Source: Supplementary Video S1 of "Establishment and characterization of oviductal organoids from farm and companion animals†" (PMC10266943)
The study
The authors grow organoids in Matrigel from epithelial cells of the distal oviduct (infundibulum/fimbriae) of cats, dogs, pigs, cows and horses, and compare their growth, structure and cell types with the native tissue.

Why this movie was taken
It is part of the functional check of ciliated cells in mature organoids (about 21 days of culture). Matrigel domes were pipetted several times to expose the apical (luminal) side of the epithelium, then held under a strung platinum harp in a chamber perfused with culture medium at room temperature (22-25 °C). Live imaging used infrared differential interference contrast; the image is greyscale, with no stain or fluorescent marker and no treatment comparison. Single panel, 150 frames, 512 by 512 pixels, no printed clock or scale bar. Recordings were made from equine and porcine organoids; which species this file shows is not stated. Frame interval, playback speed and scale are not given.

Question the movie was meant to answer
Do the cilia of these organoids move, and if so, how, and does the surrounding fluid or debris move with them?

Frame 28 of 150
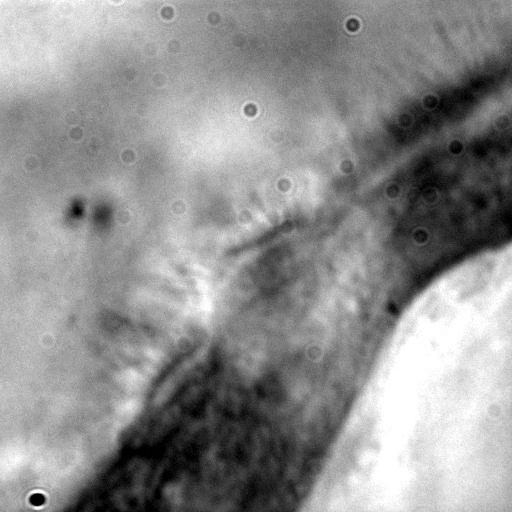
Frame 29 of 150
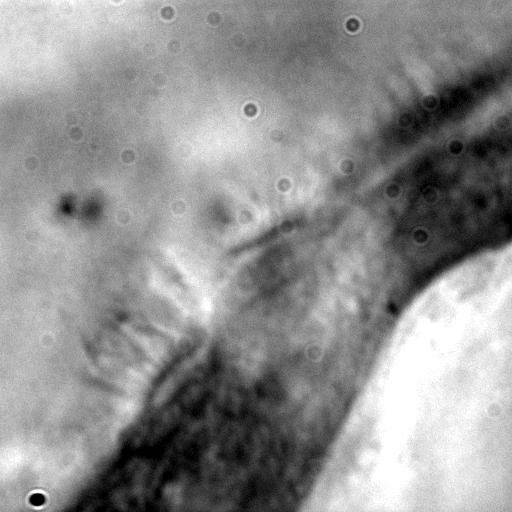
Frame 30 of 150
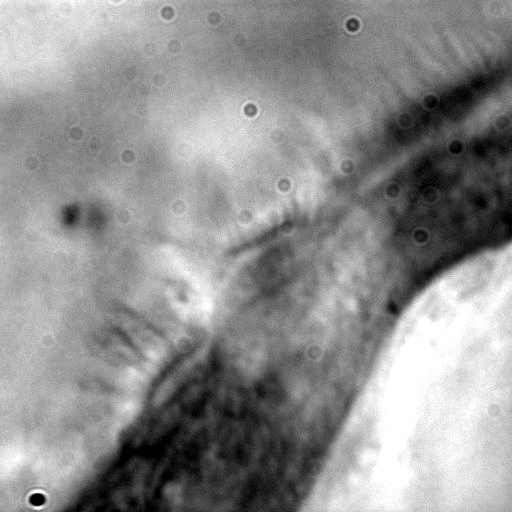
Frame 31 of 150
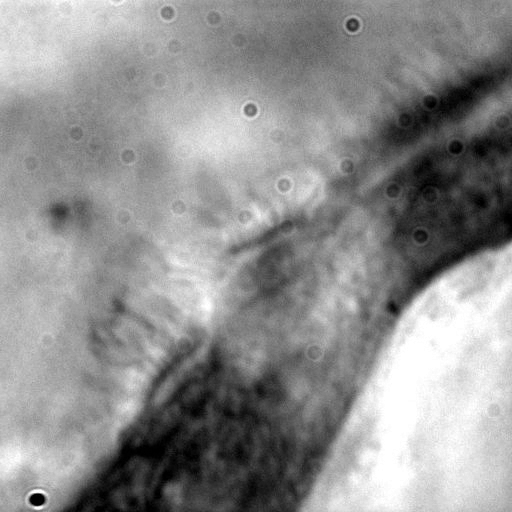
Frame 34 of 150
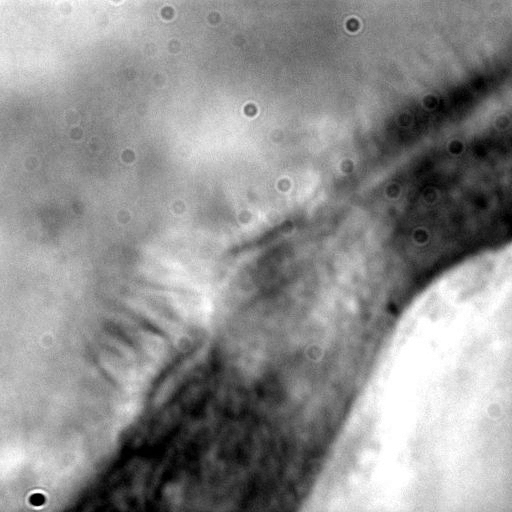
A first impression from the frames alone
Debris ratchets back and forth at the tuft's sampled rhythm while gaining net distance. Seen: the pair steps away from the tuft, partly returns, then steps away again on successive frames. Each retreat is longer than the return, and the alternation matches the tuft's near every-second-frame posture change. Known: at low Reynolds number, oscillating cilia move fluid forward and back, and net flow comes from stroke asymmetry. Inference: the body may report both the oscillating and the net flow of the tuft. Steady perfusion alone would not give reversals at the ciliary rhythm. Only a few cycles are available, and coarse sampling hides the true rate.

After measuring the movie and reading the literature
One debris pair jerks back and forth near cilia
One pair of debris bodies drifting past beating cilia of an oviduct organoid jerked outward and back three times within six frames while moving along the tissue, as stirring by cilia would do, but this single short event cannot show that the cilia caused it.

What would prove the idea cannot be tested here: no arrested cilia, no recording without perfusion, no second movie, and sampling close to the apparent rhythm. The one available test of cause, matching debris motion to ciliary posture, fails its own positive control: two halves of the same tuft are almost never linked by it. Its non-significant result for debris and tuft therefore says nothing either way.

What is seen is narrower. One of one large debris pair, carried along the epithelium, moves outward and back three times in the six steps of frames 27-33. Steps are about 10 px; static dust and tissue move less than 0.1 px. In frames 28-31 both bodies shift together at constant spacing, so this is translation. Later frames rest on a single blurring body, and earlier ones change shape.

The direction was partly misread. Reversals lie along the normal to the surface, while movement along it is forward in 26 of 26 steps. The pair does not gain distance from the tuft: it is closer at frame 33 than at frame 27. Gain from the notch depends on tracker and starting frame. Whether every retreat exceeds the next return also depends on the tracker. This is cross-wise jerking on top of drift along the tissue, not a ratchet away from the tuft.

The rhythm is suggestive only. Tuft and notch peak near 0.47 cycles per frame. The debris fits 0.48 over one span but 0.30 over another. Alternation is strong in 27-33, a window picked after seeing it (p 0.046), and absent in frames 12-20. A second, distant body shows none along the normal but a weak alternation along the tangent, possibly centroid noise, so it is not a clean control.

Ciliary stirring is still the likeliest driver, at about 0.6, because beating cilia lie nearby and static structures do not share the motion. Pulsation from perfusion or suction remains open. Published theory for nasal cilia predicts oscillation plus smaller net flow, with the oscillation important only very close to the cilia; at roughly 100 px from the notch tips this debris may be outside that range. The source paper reports unidirectional flow of debris from this movie, and no figure or supplement measures it. What remains new is one untested example of a known kind.

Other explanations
1. Perfusion or vacuum-suction pulsation, 0.2, alone or with ciliary drift. For: steady perfusion and suction were on; the body is already carried by some flow; weak 0.133 cycles/frame motion in tissue; the late body also shows weak tangential alternation. Against: the tissue rhythm differs; no reversals in frames 12-20. Not excluded.
2. Rotation, defocus or shape change read as movement, 0.12. For: DIC contrast inverts and one body fades, so 20-27 and 33-38 are unreliable, and 32-33 rests on one body. Against: paired translation at constant separation in 28-31.
3. Swapped frames or vibration, about 0.03. Against: contrast and area trend, static dust and tissue.
4. Uneven frame intervals, about 0.01: cannot make negative steps.
5. Self-propelled or tethered body, about 0.04: not tested; it is carried about 180 px by template over frames 12-38.

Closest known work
Nearest: PMC5510810 (opened), a model for nasal cilia in water: oscillatory fluid motion at first order, steady net motion at second order, the oscillating part significant only very close to the ciliated edge. Same: oscillation plus net drift. Differs: airway model; here one irregular debris pair near an oviduct organoid, about 106-122 px (by peak) from the notch-tip reference point, so its stated range may even speak against a ciliary cause. Left as new: one untested example in an oviduct organoid movie. 
PMC5510807 (opened): bead tracking over nasal cilia; straight trajectories selected, steady speed measured. 
PMC4832340 (opened): bovine oviduct, bead transport speed at 12 frames/s and beat frequency at 100 frames/s; no reversals in the passages returned. 
PMC13128679 and PMC9230449: titles and openings only: mouse oocyte transport against flow; equine oviduct organoids.

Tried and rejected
Stage drift or vibration: rejected. Swapped frames: unlikely. Fading of one body as sole cause: rejected for 28-31 only. Phase locking to cilia: test inconclusive because its positive control failed; the notch p 0.03 over frames 13-37 is one of many uncorrected tests, and the flat control gave 0.06 in the 20-37 window. Net gain from the tuft: rejected. One rhythm through the whole passage: not robust. Late body as clean negative control: withdrawn, it alternates weakly tangentially. Dark body at top edge: track too poor.

